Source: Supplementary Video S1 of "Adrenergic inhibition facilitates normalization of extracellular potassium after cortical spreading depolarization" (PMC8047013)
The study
The authors apply potassium chloride (KCl) to the cortex of living, anaesthetised mice to induce cortical spreading depolarization, and test whether blocking adrenergic receptors alters the response and the later return of neural activity.

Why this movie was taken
It is the basic cortex-wide recording, in a mouse not given adrenergic blockers. The G7NG817 transgenic mouse expresses the calcium sensor G-CaMP7 in neurons and astrocytes (grey levels, brighter when calcium rises). The dorsal cortex is viewed through the skull, made more transparent, with a fluorescence stereomicroscope. KCl (300 mM) is put on a small craniotomy over the visual cortex of one hemisphere; the bright spot at lower left is probably this site, but it is not labelled. Urethane anaesthesia, 37 °C. One panel; the printed clock runs from 00:00 to 08:19 (read as min:s), about 1 s per frame; playback is 30 times real time. Whether clock zero is exactly the moment of KCl application is not stated. No scale bar.

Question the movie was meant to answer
Does the calcium signal change across the dorsal cortex after local KCl application, and if so when, where and how often?

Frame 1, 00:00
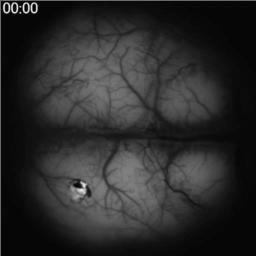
Both cerebral hemispheres lie exposed here, separated by the midline, where the sagittal sinus runs, and drained and fed by surface vessels that look dark because blood absorbs the light. Beneath them, cortical neurons and astrocytes carry G-CaMP7, so brightness reports their pooled cytosolic calcium, with no way to separate the two cell types at this scale. At rest, Na⁺/K⁺-ATPase and astrocytic uptake keep extracellular potassium near 3 mM, and pumps and exchangers hold cytosolic calcium around 100 nM. Concentrated KCl can overwhelm that clearance. In other work, neurons then depolarize almost completely, release potassium and glutamate, and recruit their neighbours, while calcium enters through voltage-gated and NMDA channels; the resulting wave creeps at a few millimetres per minute. The experiment asks whether such a response arises here, how far it travels and whether it repeats.

For now the cortex appears to be at baseline: both hemispheres show similar, diffuse, moderate fluorescence, with no bright front, even around the probable craniotomy. That spot's intense brightness and sharp dark edges more likely come from exposed tissue or fluid glare than from calcium. If it marks visual cortex, posterior lies toward that end. One frame cannot reveal ongoing activity or whether KCl has already arrived.

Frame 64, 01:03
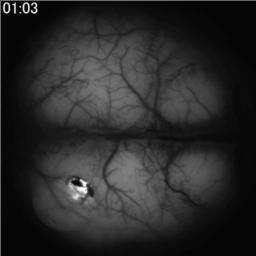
The cortex stays at its baseline until the KCl is delivered at 01:02. Before that, both hemispheres are active: their G-CaMP7 signal fluctuates by about 2–3% and almost in unison, probably the slow spontaneous activity of urethane-anaesthetised cortex, sampled here only once per second. At 01:02 a thin applicator carrying a bright drop reaches the craniotomy from the lateral side, and by 01:03 it has gone. The bright spot is therefore the stimulated site, although the movie itself does not name the fluid.

The fluid now spreads as a smooth, rounded pool toward the lateral and posterior edge, and its lens effect probably enlarges and brightens the opening and slightly shifts nearby vessels. This edge appears at once, far too fast for a calcium wave.

Potassium now reaches the exposed visual cortex, where it should shift the potassium equilibrium potential and depolarize neurons and astrocytes. The small brightening just beside the opening could be their first calcium rise, but fluid optics could also explain it. The rest of this hemisphere and the opposite one show no front, so no regenerative wave is evident yet.

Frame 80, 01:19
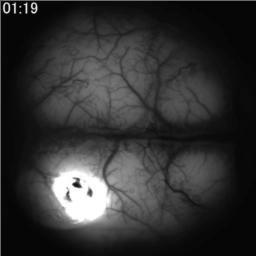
Neurons and astrocytes around the craniotomy are now taking up calcium en masse, and the response is spreading outward: a spreading depolarization has very probably ignited. From 01:06 to 01:08 the intense G-CaMP7 signal stays within the opening. By 01:11 it crosses the edge, and by 01:19 it covers a roughly round patch of visual cortex reaching the nearest large vessel. The opening's fixed dark marks barely move, so this is no longer just a liquid lens, and the small brightening at 01:03 was plausibly an early calcium rise.

Assuming typical brain size, the margin advances at about 3–5 mm/min. Potassium diffusing from the drop would cover only a fraction of that distance, so depolarized cells are probably releasing potassium and glutamate that recruit their neighbours. The patch saturates the camera, hiding the calcium amplitude, and scattered light blurs its true front. Anterior cortex and the opposite hemisphere remain at baseline.

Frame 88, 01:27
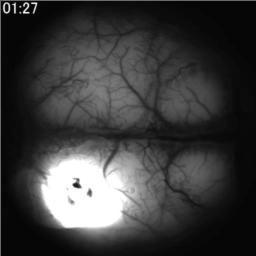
The spreading depolarization is sustaining itself: each ring of cortex it invades raises its own calcium and then recruits the next. Over these 8 s the saturated G-CaMP7 patch grows medially, anteriorly and posteriorly, its margin advancing at roughly 4–6 mm/min if brain size is typical. A signal fed only by diffusion from the drop should slow with distance, and this one shows no clear slowing, so local release of potassium and glutamate remains the likely driver.

At the large surface vessel, tissue on the far side brightens from about 01:23–01:24, and by 01:27 the glow swamps the vessel's lower course. The vessel lies over the cortex, so the cells beneath it can carry the wave past. Its apparent thinning is probably glare, not evidence of constriction. The straight lateral margin more likely marks the edge of the imaged cortex or fluid than a halted wave.

Saturation hides any recovery behind the front. Farther anterior cortex shows no distinct front yet, and the opposite hemisphere stays at baseline.

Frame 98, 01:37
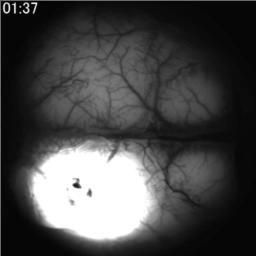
The spreading depolarization keeps recruiting fresh cortex, with no sign of running down. Over these 10 s the saturated G-CaMP7 patch advances fairly steadily toward anterior cortex at roughly 5–6 mm/min, assuming typical brain size, engulfing tissue and small vessels beyond the large vessel. Steady progress this far from the drop strengthens the case for a regenerative wave.

The margin moves more slowly toward the midline and posterior edge. Cells there may propagate the wave less readily, but weaker illumination and a fixed saturation threshold could produce the same asymmetry. Laterally, the signal bulges past the formerly straight margin from about 01:29–01:30, so my earlier suggestion that this marked the edge of the imaged cortex was wrong, at least for its anterior part; a local optical obstruction is possible.

The glow ahead of the front could be scattered light or early calcium entry. Frontal cortex shows no front, and the opposite hemisphere remains at baseline. Recovery behind the front remains hidden by saturation.

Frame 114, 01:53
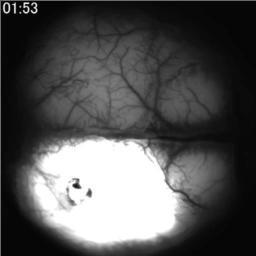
The spreading depolarization now has two phases visible at once: cells at the front are still being recruited, while some of the first tissue invaded starts to recover. Toward frontal cortex the saturated margin keeps advancing at roughly 5 mm/min, assuming typical brain size. It meets the next large vessel at about 01:48, and by 01:53 a small patch beyond it brightens, suggesting that cells past the vessel are joining, though scattered light could contribute.

Medially, the signal reaches the edge of the sagittal sinus, so the earlier lag there was a delay, not a block. Across the sinus, the opposite hemisphere brightens too, by up to about 60% in the strip nearest the midline but only a few percent farther laterally. This smooth fall-off, with no front of its own, points to light scattered from the invaded side; millimetre-scale spread is expected in such imaging (PMC7647397). In other work, these waves need continuous grey matter, which the interhemispheric fissure interrupts.

Posterior to the craniotomy, G-CaMP7 falls below saturation from about 01:48 and a vessel reappears, some 30 s after the wave arrived. Calcium extrusion by pumps and exchangers probably explains this, as ion gradients recover, but altered blood absorption could also dim the signal.

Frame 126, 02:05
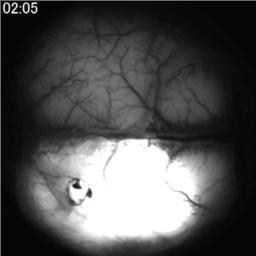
The spreading depolarization is now a travelling band, with cells recruited ahead and calcium falling behind. The patch beyond the anterior large vessel saturates from about 01:57 and then expands, so cells past that vessel have indeed joined. The front still covers roughly 4–5 mm/min, assuming typical brain size, and has not yet saturated the frontal tip.

Behind it, G-CaMP7 drops below saturation posterior to the craniotomy, then medially, and the first vessel the wave crossed re-emerges at its midline end from about 01:59. Cells there are probably clearing calcium as Na⁺/K⁺-ATPase and astrocytes restore ion gradients, although the tissue remains brighter than the opposite, quiet hemisphere. Recovery does not strictly follow invasion order: a late-invaded patch near the midline dims before tissue just anterior to the drop. Persistent potassium could prolong depolarization near the drop, but weaker medial illumination or blood absorption could also explain this. Falling calcium does not show that neural activity has returned.

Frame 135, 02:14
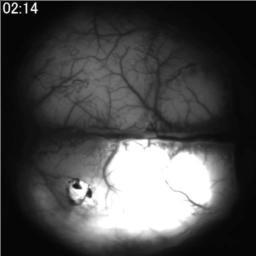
The spreading depolarization is still invading frontal cortex while recovery now sweeps anteriorly behind it. The leading margin of saturated G-CaMP7 advances steadily toward the frontal pole, at roughly 4–5 mm/min if brain size is typical, while the trailing margin moves forward at a similar pace medially. A travelling band like this fits cells that each pass through a limited calcium rise and then extrude it.

Along the first vessel the wave crossed, tissue that saturated by about 01:27 emerges by 02:10–02:14, some 45 s later, compared with about 30 s posteriorly. The vessel's growing visible length and branches reflect receding glare, not dilation.

Just anterior to the drop, signal also starts to fall by 02:14, so depolarization is probably ending there too. Any lingering potassium would have delayed recovery, not prevented it. No second wave is evident.

The opposite hemisphere shows no wave, and its glow near the midline moves forward with the invaded side, as scattered light would. Its spontaneous fluctuations, about 2% before the drop, have shrunk to roughly 0.5%. Lost callosal drive or a passing change in anaesthetic state could each explain this, and the decline began near the time of the drop; the cause is uncertain.

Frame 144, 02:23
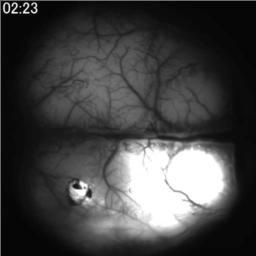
The spreading depolarization now fills a narrowing band, because cells behind it are clearing calcium faster than its front recruits new ones. The trailing margin moves anteriorly at roughly 6 mm/min if brain size is typical, and faster laterally. The saturated front gains only about 3–4 mm/min into frontal cortex, but the steepest part of the calcium rise still moves forward at 4–5 mm/min, so the wave is probably not slowing; cells near the dimly lit pole simply take longer to reach saturation.

Just anterior to the drop, cells that had lagged are now catching up: a broad area drops below saturation almost together from 02:16, after about a minute there, uncovering the first vessel's lateral branches. Calcium is probably falling as cells repolarize and extrude it, so local potassium no longer seems to hold them depolarized. Near the midline, tissue also dims from about 02:18–02:20, well ahead of the main trailing margin, so recovery follows local conditions as well as invasion order; weaker signal there could contribute.

The opposite frontal cortex brightens by about a fifth, most near the midline, which fits light scattered from the invaded frontal pole. No wave crosses to it, and no second wave appears.

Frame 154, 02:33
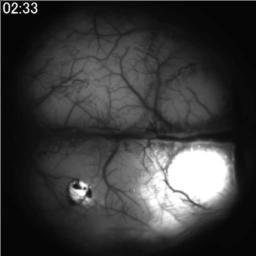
The spreading depolarization is now mostly confined to frontal cortex, because cells behind the anterior large vessel are leaving their high-calcium state. Medial tissue there drops below saturation first, revealing a vessel's branches toward the sagittal sinus by 02:28. More lateral cells follow from about 02:30, and by 02:33 only broken bright remnants persist, some 45 s after the front passed. That is close to the duration farther back, as expected if each region completes a similar cycle of calcium entry and extrusion. The dark flecks are probably small vessels emerging from glare.

Beyond the vessel, the wave reaches the last visible cortex: cells at the frontal margin show their steepest calcium rise by about 02:22–02:27 and peak near 02:30 without saturating the camera. The saturated patch seems to creep because this margin is dimly lit, so its slow edge does not show that the wave itself has slowed.

Lateral to the drop, the lingering glow fades too. Cortex around the craniotomy now looks dimmer than the opposite hemisphere; silenced activity might lower calcium, but altered blood absorption or illumination could explain this. No second wave is visible.

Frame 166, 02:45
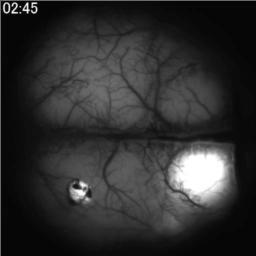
The spreading depolarization has run out of fresh visible cortex, and the system now shifts from recruitment to recovery. Cells behind the anterior large vessel finish clearing calcium: G-CaMP7 there fades steadily, leaving only a faint lateral glow by 02:45. The most frontal cells have passed their calcium peak and decline from about 02:34, so the saturated patch stops growing and then pulls back. Cells near the vessel, which saturated from about 01:57, drop below saturation from about 02:39–02:41, uncovering fine branches. That is again roughly 45 s after invasion.

By 02:45 the patch is shrinking on all sides, although the most anterior cells were invaded last. A general calcium decline would produce this, because dimly lit edges cross the saturation threshold first, so the retreat need not be a reversed wave. The wave probably ended at the limit of the grey matter or of the exposed field; travel into hidden cortex is possible.

Tissue the wave has left does not simply return to rest. Around the first large vessel it falls through its starting level and by 02:45 is already about 20–25% below it, while the opposite hemisphere is only a few percent below its own. No second wave has appeared.

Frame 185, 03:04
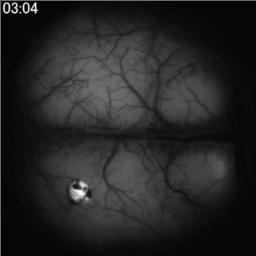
Frontal neurons and astrocytes now clear their calcium, bringing the first spreading depolarization close to its end across the visible hemisphere about two minutes after ignition. G-CaMP7 falls out of saturation there by about 02:51–02:54, so the decline itself becomes readable: a smooth fall over roughly 10–15 s to near the level of tissue behind. The sensor's own decay is probably faster, so this pace more likely reflects cells repolarizing, closing their calcium channels and extruding calcium.

Cells near the anterior large vessel dim first, and the last glow sits at the frontal end, where the wave arrived last. This order supports reading the earlier all-round shrinkage as a threshold effect rather than a reversed wave. The lateral remnant also fades by about 02:54.

Behind the wave, spontaneous activity is nearly gone. Cortex that fluctuated by 2–3% before the drop now varies by only a few tenths of a percent, while the opposite hemisphere again fluctuates by about 1.5–2%. The invaded side has also settled about 20–30% below its starting brightness. Silenced firing probably lowers calcium, although extra blood absorption could add to the dimming. No second wave has started around the craniotomy, although KCl may still be present there.

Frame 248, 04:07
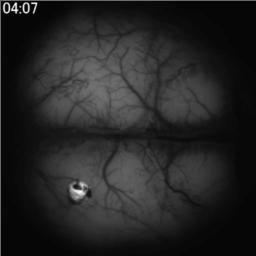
The first spreading depolarization finishes, and the invaded cortex enters a depressed interval. The last frontal cells clear their calcium by 03:14, about two minutes after ignition. For the next 50 s or so, neither hemisphere shows a new front.

The silence is one-sided. From 03:20 to 04:05 the invaded hemisphere's fluctuations stay at roughly a tenth of their pre-drop size and no longer follow the opposite hemisphere, which fluctuates by about 2% as before. A change in lamp, movement or anaesthesia would affect both sides, so spontaneous neural activity is probably suppressed. In urethane-anaesthetised rats, spreading depolarization likewise strongly depresses slow activity on the invaded side (PMC10789028).

Tissue around the craniotomy left its high-calcium state by about 02:20, yet no second wave has ignited there. Either potassium has fallen below threshold through dilution and uptake, or the cells are still refractory. In other work, incomplete ion recovery and inactivated sodium channels make cortex resist another wave for a minute or more. The bright opening changes shape slightly, probably because fluid shifts.

The invaded side is 20–32% below its starting brightness at 03:20 and has regained only a few percentage points by 04:05. Lower calcium in silenced cells could explain this, but altered blood absorption remains an alternative.

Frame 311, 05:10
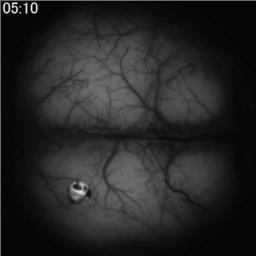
Cells at the rim of the craniotomy become excited again, but this second response stays local and dies out. G-CaMP7 rises faintly on the posteromedial rim from about 04:10–04:15, forms a bright patch on the medial rim by 04:28, shifts to the anterior rim by 04:38, and survives only as a weak anterolateral glow at 04:49. By 05:00 it is gone. Its orderly turn around the opening, at roughly 4–5 mm/min if brain size is typical, suggests a small, abortive spreading depolarization. KCl fluid creeping along the rim could recruit cells in the same order, though the opening's dark marks stay fixed and no applicator reappears.

Some potassium probably remains, lowering the threshold beside the opening, while cells farther out are still refractory or too well buffered to be recruited. Each rim sector also recovers within about 10–20 s, faster than in the first wave, so less potassium and glutamate may be released.

Elsewhere neither hemisphere shows a wave. The invaded side's spontaneous fluctuations remain almost absent, with only a hint near the midline, although its brightness climbs to within 10–20% of its starting level. Brightness therefore recovers ahead of activity, which suggests that blood volume or resting calcium contributes to it.

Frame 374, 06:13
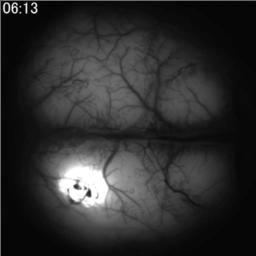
A second strong spreading depolarization has very probably ignited in visual cortex, about 4 min 40 s after the first. No front exists until 05:42. Cells on the medial rim of the craniotomy then raise G-CaMP7 signal faintly by 05:52, form a saturated cap by 06:02, and by 06:13 the activity has wrapped around the anterior and posterior rims and reached the first large vessel.

The invaded cortex had begun to wake before this: weak fluctuations again follow the opposite hemisphere, but at only about 5–15% of their pre-drop strength, most near the midline and in frontal cortex. Excitability was thus returning while activity remained largely suppressed.

Potassium probably lingers at this rim, where the smaller response also passed. The same site now recruits far more tissue, which favours refractoriness over loss of KCl as the reason for the long pause. No applicator returns, so fresh KCl is unlikely; a thin dark arc appears along the anterior rim by 05:42, however, so retreating or drying fluid could have helped.

If brain size is typical, the front circles the rim at about 4–5 mm/min but moves outward more slowly, especially medially, where residual refractoriness or dim illumination could hold it back. Whether it will escape to frontal cortex is undecided. The opposite hemisphere shows no wave.

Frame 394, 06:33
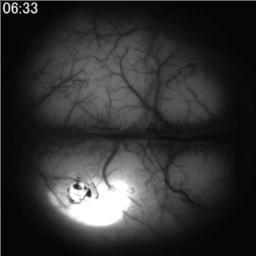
The second spreading depolarization has escaped the craniotomy rim, but only in some directions. Cells beyond the first large vessel raise G-CaMP7 from about 06:16–06:20 and saturate by 06:23, while the main front sweeps anterolaterally and around the lateral rim. It gains roughly 3 mm/min if brain size is typical, slower than the first wave. Partly recovered sodium channels and ion gradients could weaken recruitment in this previously invaded cortex.

Medially, the wave fails to advance. Cells there drop below saturation from about 06:20–06:23, and tissue along the medial and posterior rim follows by 06:33. The medial cap therefore lasted only about 20–30 s, nearer the local response than the first wave's 30–45 s. Residual refractoriness or stronger potassium clearance could explain both the failure and the shorter calcium rise; in a model, tissue that recovers slowly is likewise bypassed by the next wave (PMC3882242). A smaller rise crossing a fixed saturation threshold would also look briefer.

The active tissue now forms a crescent, with recovering cells behind it. Frontal cortex remains uninvaded, and the opposite hemisphere keeps its ordinary fluctuations without a wave.

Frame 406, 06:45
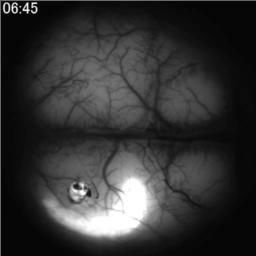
The second spreading depolarization is now a thin travelling arc, because cells behind its front recover faster than new ones are recruited. If brain size is typical, saturated G-CaMP7 advances anteriorly at about 3–4 mm/min and laterally at about 2 mm/min, while the trailing margin follows at roughly 6 mm/min, uncovering the first vessel's lateral branches. Cells beyond that vessel, saturated by 06:23, drop below saturation by about 06:41–06:45. Their roughly 20 s compares with 45 s in the first wave, so the shorter response also holds away from the drop. Faster potassium clearance or less calcium entry into incompletely recovered cells could explain this, as could a lower peak crossing the same threshold.

The arc's medial end travels anteriorly without spreading toward the midline, so recruitment there remains blocked or subthreshold. Its posterolateral arm dims, perhaps as this part runs out of visible cortex. The rim has recovered without reigniting; frontal cortex is not yet invaded, and the opposite hemisphere shows no wave.

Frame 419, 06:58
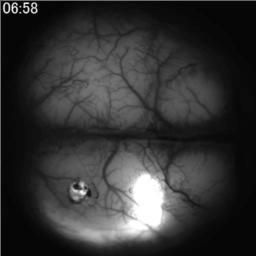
The second spreading depolarization keeps recruiting cortex anteriorly while its lateral arm collapses, turning the long arc into a compact band. Saturated G-CaMP7 advances toward frontal cortex at about 3 mm/min if brain size is typical, and by 06:58 its medial part abuts the anterior large vessel. That is roughly a minute after ignition, compared with about 40 s for the first wave, in keeping with weaker recruitment of incompletely recovered cells.

Medially, cells behind the front now recover at nearly the pace of new recruitment, so the band keeps a similar width. Laterally, recovery is faster: cells along the posterolateral margin drop below saturation together from about 06:52, leaving a fading glow with little further outward advance. They have probably run out of visible cortex to recruit and are extruding calcium.

The band's medial end gains only slightly toward the midline, so most medial tissue still resists invasion. Cells beyond the anterior vessel show no distinct front, and no wave appears in the opposite hemisphere.

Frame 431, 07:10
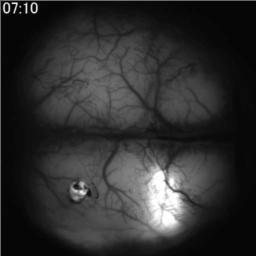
The second spreading depolarization is now passing the anterior large vessel, while cells in its wake recover almost as fast as new ones are recruited. Beyond the vessel's medial part, G-CaMP7 brightens from about 07:06–07:08 and forms a distinct patch by 07:10, so cells there are probably taking up calcium, although scattered light may contribute, as when the first wave reached this vessel. More laterally, the front gains roughly 3–4 mm/min if brain size is typical.

The band no longer saturates evenly. A branching small vessel stays visible as the front passes it, and gaps open inside the band by 07:08–07:10. The first wave swamped such detail, so calcium probably peaks lower this time, at least here, as expected from incompletely recovered cells; early recovery or altered blood absorption could contribute.

The posterolateral glow fades almost completely, showing that calcium there falls without further recruitment. The medial tip follows the vessel only slightly toward the midline. Most medial cortex and frontal cortex farther forward are not invaded, and the opposite hemisphere shows no wave.

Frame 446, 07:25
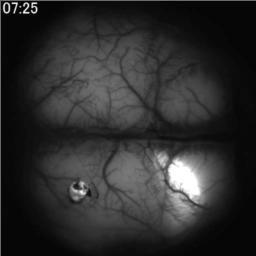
The second spreading depolarization has crossed the anterior large vessel and is invading frontal cortex, while most cells behind the vessel clear their calcium. The patch beyond it saturates broadly by about 07:15–07:18, confirming recruitment rather than scattered light alone, and its front advances at roughly 3–5 mm/min if brain size is typical. This patch looks more uniform than the gapped band behind, so weak recruitment was probably local. A stronger calcium rise there is possible, but fewer surface vessels or better illumination could also explain it.

Behind the vessel, cells drop below saturation from the posterior margin forward, leaving a fading, vessel-streaked lateral glow by 07:25. They stayed saturated for only some 15–20 s, again short.

Medially, a small patch between vessel branches brightens from about 07:15 and moves toward the midline as tissue behind it dims. Medial cortex here is therefore recruitable, so the earlier suggestion of a block holds only farther posterior. The rim does not reignite, and the opposite hemisphere shows no wave.

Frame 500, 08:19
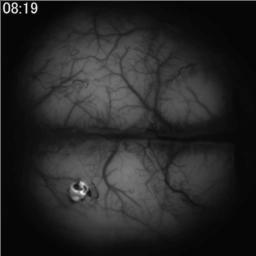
The second spreading depolarization sweeps the remaining frontal cortex and ends there. Its front advances until about 07:43, at roughly 4 mm/min if brain size is typical, while cells beside the anterior large vessel leave saturation at about 07:27–07:32, only some 11–16 s after reaching it. This compares with about 40–45 s in the first wave. Earlier medial weakness does not persist here: the activity reaches close to the sinus, and the last glow lies frontomedially. G-CaMP7 is largely unsaturated by 07:52 and near background by 08:10, so cells are probably repolarizing and extruding calcium with no visible cortex left to recruit.

Recently invaded frontal tissue ends about a fifth below its pre-drop brightness, whereas medial tissue the second wave bypassed is within a few percent of it. Suppressed activity or blood absorption could explain this.

Overall, visual cortex launched two hemisphere-scale waves about 4 min 40 s apart, plus one local response between them, after a single drop; the opposite hemisphere showed no wave. Spontaneous fluctuations on the invaded side are still far below their starting strength at the end, at most about a seventh of it, even in bypassed medial cortex, so normal activity has probably not returned.

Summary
Neurons and astrocytes hold potassium and calcium gradients that a strong local potassium load can collapse. Depolarized cells then probably release potassium and glutamate, recruiting their neighbours while calcium enters; pumps and exchangers later reverse this. G-CaMP7 reports the calcium part, pooled across both cell types.

Both hemispheres fluctuated together by about 2–3% until an applicator placed a drop on the craniotomy at 01:02. Around 01:06–01:11 a spreading depolarization very probably ignited there. It crossed the hemisphere at roughly 4–6 mm/min, assuming typical brain size, and reached the frontal margin by about 02:25. Most regions stayed saturated for about 30–45 s, up to a minute just anterior to the drop, and calcium had fallen everywhere by 03:14. The invaded cortex was then 20–30% dimmer than before and had lost about nine tenths of its spontaneous fluctuations, while the opposite hemisphere kept fluctuating. Cells at the craniotomy rim responded again from about 04:10 to 04:55, but that response died locally.

A second wave began around 05:52, with no further application seen. Its front was slower, about 3–4 mm/min, with calcium rises lasting about half as long, and it bypassed posteromedial cortex. It swept frontal cortex and faded by 08:10. The opposite hemisphere showed no wave; its brightening during the first wave faded with distance from the invaded side, as scattered light would.

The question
Yes. Calcium rises as a travelling wave that starts where the drop is placed and crosses most of the visible cortex of that hemisphere. Two such waves occur, at about 01:06–03:14 and 05:52–08:10, with one local response between them. The 00:00 frame shows baseline, 01:02 the application, 01:53 the first wave at mid-course, 02:45 its frontal end, 06:33 the narrower second wave and 08:19 the return toward baseline.

The movie answers when, where and how often clearly for this animal and field. Ignition within seconds of the drop strongly suggests that the KCl caused the first wave, but no control drop is shown. It records calcium, not depolarization, and saturation hides amplitude, especially in the first wave.

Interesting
First, spontaneous fluctuations vanished only where the wave had passed. By 05:00–05:43, just before the second wave, they had regained only about 5–15% of their strength. This is probably the depression that follows spreading depolarization; in urethane-anaesthetised rats slow activity is likewise strongly suppressed on the invaded side (PMC10789028). I am confident of the loss, less so that it is purely neuronal, because one image per second undersamples it. Electrocorticography would test this.

Second, the second wave was briefer, often peaked below saturation, and bypassed posteromedial tissue that the first had invaded. Incomplete recovery could explain all three; in a model, slowly recovering tissue is bypassed (PMC3882242). The route is clear, the durations less so, because a lower peak crosses saturation differently. Unsaturated imaging with potassium electrodes, varying the interval between waves, would help.

Third, the response at 04:10–04:55 turned around the craniotomy rim without spreading. This suggests an excitable rim beside refractory cortex, although creeping KCl fluid could mimic it; confidence is moderate. DC electrodes and a dye in the KCl would separate them.

The dimming after each wave has an uncertain cause: lower calcium or altered blood absorption. Haemoglobin reflectance imaging would separate these.

